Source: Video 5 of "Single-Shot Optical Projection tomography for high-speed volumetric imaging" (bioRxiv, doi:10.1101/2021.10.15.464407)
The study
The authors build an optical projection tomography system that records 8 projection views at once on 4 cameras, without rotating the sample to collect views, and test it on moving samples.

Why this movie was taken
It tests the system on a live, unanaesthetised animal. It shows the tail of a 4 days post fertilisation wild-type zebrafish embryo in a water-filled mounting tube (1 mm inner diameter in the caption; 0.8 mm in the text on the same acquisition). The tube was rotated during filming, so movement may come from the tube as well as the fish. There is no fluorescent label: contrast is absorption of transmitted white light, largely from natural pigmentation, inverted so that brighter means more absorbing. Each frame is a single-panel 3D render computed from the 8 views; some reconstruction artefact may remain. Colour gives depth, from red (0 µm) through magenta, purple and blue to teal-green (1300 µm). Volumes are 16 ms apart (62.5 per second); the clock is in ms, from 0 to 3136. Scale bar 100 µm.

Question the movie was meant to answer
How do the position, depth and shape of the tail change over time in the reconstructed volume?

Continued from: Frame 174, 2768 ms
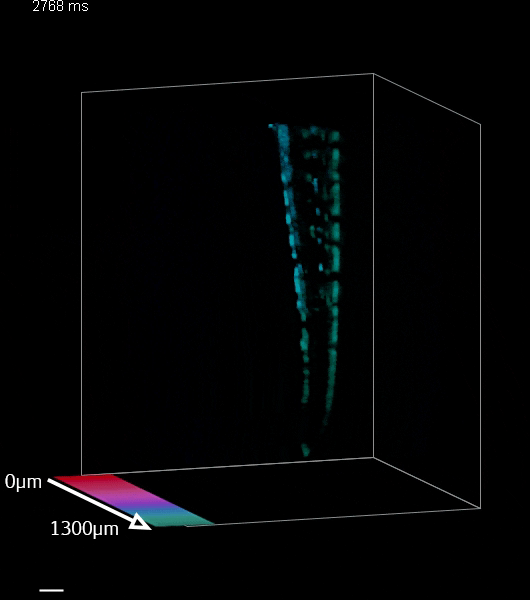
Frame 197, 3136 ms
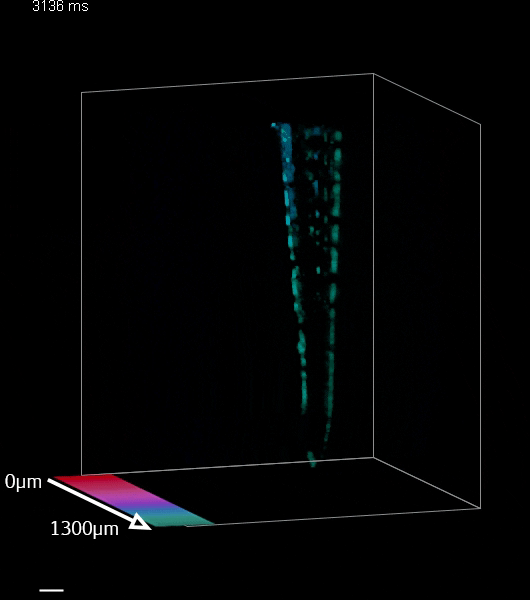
The fish swims on to about 3000 ms and then ends its second bout, as left and right muscle blocks cease to be driven in alternation. The shallow anterior region spreads into mid-tail at 2832, 2880, 2928 and 2976 ms, so the beat is still about 53 ms, roughly 19 per second, and still travels tailward. From about 3010 ms the swings shrink, a weak deep phase appears near 3056 ms, and by about 3100 to 3136 ms the tail is nearly motionless: almost straight, with its anterior part shallower than caudal. Fading spinal drive would let the notochord and passive muscle straighten the tail, as after the first bout.

The bout lasted about 2.2 s. Swimming episodes of seconds are typical of 2–3 day larvae and give way by 4–5 days to bouts of hundreds of milliseconds (PMC7029186), so this may be the younger burst-swimming pattern, or a response to the tube and its rotation. The steady tailward wave looks like ordinary swimming and does not suggest a separate struggle pattern.

The tail's mean position has not drifted since about 2780 ms, about a quarter of a second before the beating faded, so the tube has probably stopped turning. The remaining depth gradient may be a tilted body or slight residual tone.

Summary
The larval tail is a swimming organ: left and right muscle blocks, alternately driven by spinal circuits, bend a springy notochord. Melanophore stripes made this visible. The first bout began at about 32 ms, beating roughly 22 times per second, slowed to about 18 as it weakened, and faded by about 640 ms. Throughout, the bend reached the tip later than the front, a tailward wave occupying most of a wavelength along the imaged tail. The tail then rested for about a quarter of a second.

A second bout began near 900 ms and ran without a pause to about 3050 ms. The fish was nearly side-on for much of it, so bends ran mainly along depth. The beat was about 21 per second at first and settled near 19 from about 1450 ms, again travelling tailward, before fading to stillness by about 3100 ms.

Tube rotation probably carried and rolled the fish one way until about 1650 ms, stopped until about 2200 ms, turned back, and stopped again near 2780 ms. At 3136 ms the pose resembles that at about 1136 ms. The beat continued through each change.

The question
The movie answers this well for position, depth and shape. The tail lies shallow at 0 ms and moves deeper and sideways, is deepest at roughly 1150–1350 ms, lies farthest sideways and somewhat shallower at about 1650–2200 ms, then retraces part of the path. Changing stripe spacing shows roll. Sideways bends reverse between neighbouring volumes, as at 80–96 and 240–256 ms, and bends along depth repeat about every 48 to 53 ms. Slow, smooth carriage and fast reversing bends separate cleanly, although tube angle is not given. With 16 ms sampling a rate near 40 per second is possible in principle, but the wave would then have to run headward. Depth is poorly resolved near the deep end of the scale. Only pigment outlines shape, so muscle and fin fold remain unseen.

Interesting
1. The second bout lasted about 2.2 s, against about 0.6 s for the first, at a similar rate. Seconds-long episodes belong to 2–3 day larvae and shorten by 4–5 days (PMC7029186), so this fish may be switching between swimming modes, or the tube may prolong the bout through touch or balance organs. The beat held through the tube's stop and reversal, so rotation alone does not set it. I am sure of the length, unsure of the cause. Compare stationary and rotating tubes, and larvae with and without utricular otoliths.

2. The beat slowed within each bout, from about 22 to 18 per second in the first and from 21 to 19 in the second. This could be waning descending drive or a change in which motor neurons are recruited. I am fairly sure of the slowing. Record motor nerves during fictive swimming, and film at 500 Hz.

3. Flank melanophores resolved into two lines, probably left and right lateral stripes; I am fairly sure. Segment-spaced patches near one main stripe could be vessels or artefact. Compare unpigmented mutants, and image a vascular reporter alongside absorption. If confirmed, melanophores could serve as natural landmarks separating roll from twist.

